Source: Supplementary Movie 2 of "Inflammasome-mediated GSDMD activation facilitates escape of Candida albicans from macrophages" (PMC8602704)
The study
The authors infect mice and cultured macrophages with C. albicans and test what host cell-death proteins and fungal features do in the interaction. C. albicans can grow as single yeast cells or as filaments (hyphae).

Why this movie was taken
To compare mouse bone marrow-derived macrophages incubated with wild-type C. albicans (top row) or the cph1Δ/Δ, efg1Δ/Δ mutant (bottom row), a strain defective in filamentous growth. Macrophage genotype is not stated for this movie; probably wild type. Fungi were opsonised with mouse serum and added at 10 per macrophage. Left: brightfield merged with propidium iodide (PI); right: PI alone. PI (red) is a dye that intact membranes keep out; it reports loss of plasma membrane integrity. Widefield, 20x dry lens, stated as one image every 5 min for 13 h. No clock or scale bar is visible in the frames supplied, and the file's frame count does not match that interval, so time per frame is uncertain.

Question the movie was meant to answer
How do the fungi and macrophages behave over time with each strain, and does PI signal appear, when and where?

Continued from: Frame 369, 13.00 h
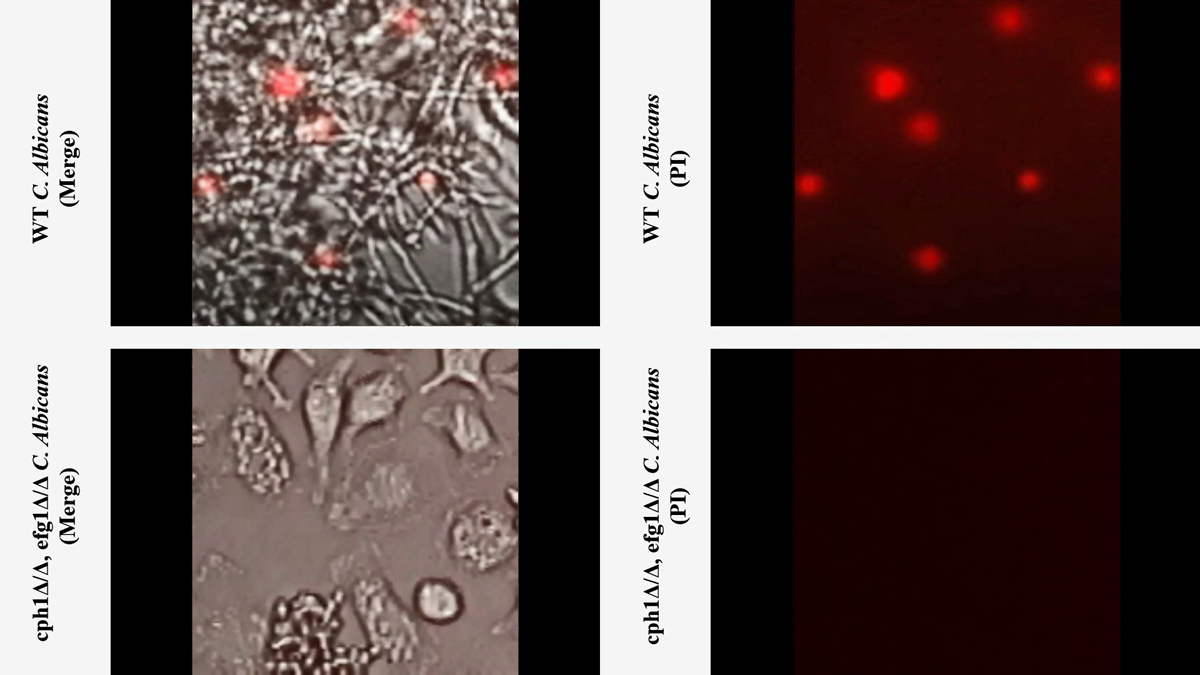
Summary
Macrophages bind and engulf opsonised *Candida*, and what follows here depends on whether the fungus can filament. Wild-type yeasts began elongating by about 1–1.7 h. Two heavily loaded macrophages lost membrane integrity at about 1.5–1.7 h, before long hyphae were visible. Two more followed at about 2.2 and 3.1 h and a fifth at 4.8 h, as hyphae grew out of the corpses and bridged to neighbours. One macrophage, drawn out along a bridging hypha and with another hypha projecting from it, excluded PI until about 8.7 h, and a seventh ruptured at 9.5 h. Branching hyphae then covered most of the field without a visible eighth death, probably because few living macrophages remained there.

The mutant stayed as short cells in strings and clumps, many apparently outside the macrophages and drifting. Its macrophages kept remodelling and all excluded PI to 13 h, including some apparently packed with fungi. One entered mitosis and cleaved at about 10 h, but its daughters may have fused back together. Times are approximate: some images were held, a few are out of order, and the PI-only panel runs up to about 30 minutes behind the merge.

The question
The movie answers this clearly for what happens, but only partly for why. With wild-type fungi, PI appears as compact, probably nuclear spots in macrophages: none at 0 h, two at 2.12 h, five at 6.85 h and seven at 10.99 and 13.00 h. These deaths accompany filament growth. With the mutant, no filaments form, macrophages stay motile and no macrophage becomes PI-positive; a faint speck at about 3–5 h moved within a fungal clump and faded. Rupture is therefore associated with Efg1/Cph1 function. PI cannot identify the death pathway, and one field per strain, uncertain uptake and the mutant's wider loss of hypha-associated factors (PMC6189146) prevent assigning the effect to filament shape alone.

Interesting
1. Early deaths precede long hyphae, whereas the stretched macrophage tolerated distortion for hours (roughly 4.5–8.7 h). This could mean two routes to rupture, such as pyroptosis and later mechanical or candidalysin damage. Companion movies of the study fit more than one route. With candidalysin-deficient fungi, which still filament, PI first appears near 5.9 h, against about 1.7 h with wild-type fungi. A field of gasdermin D-deficient macrophages ends with about 40 PI spots, against about 70 for wild type. These are single fields without cell counts, so the routes remain speculative, while the timing here is fairly secure. Test: image an inflammasome reporter, a phagosome-membrane marker and PI in the same cells, and score which changes first in early and in stretched hosts.

2. Some mutant-row macrophages apparently hold many fungi yet exclude PI (upper-left cell, about 8–13 h). Filament-defective fungi may be contained or may persist; in other work this mutant replicated as yeast inside macrophages without escaping over 24 h (PMC4256171). I am confident in the PI exclusion, less in internalisation. Test: stain external fungi, label phagosome membranes, then lyse the macrophages and plate the fungi.

3. A macrophage among mutant fungi cleaved in two, yet soon afterwards only one spread cell with one margin could be resolved. In other work, macrophages holding hyphae often fused back after mitosis, whereas division succeeded with an *efg1* mutant (PMC3430961), so failure here would be unusual. The mitosis is nearly certain; the fusion and any fungal load are not. Test: label nuclei, membranes and fungi, and compare completed divisions with those of uninfected cells.

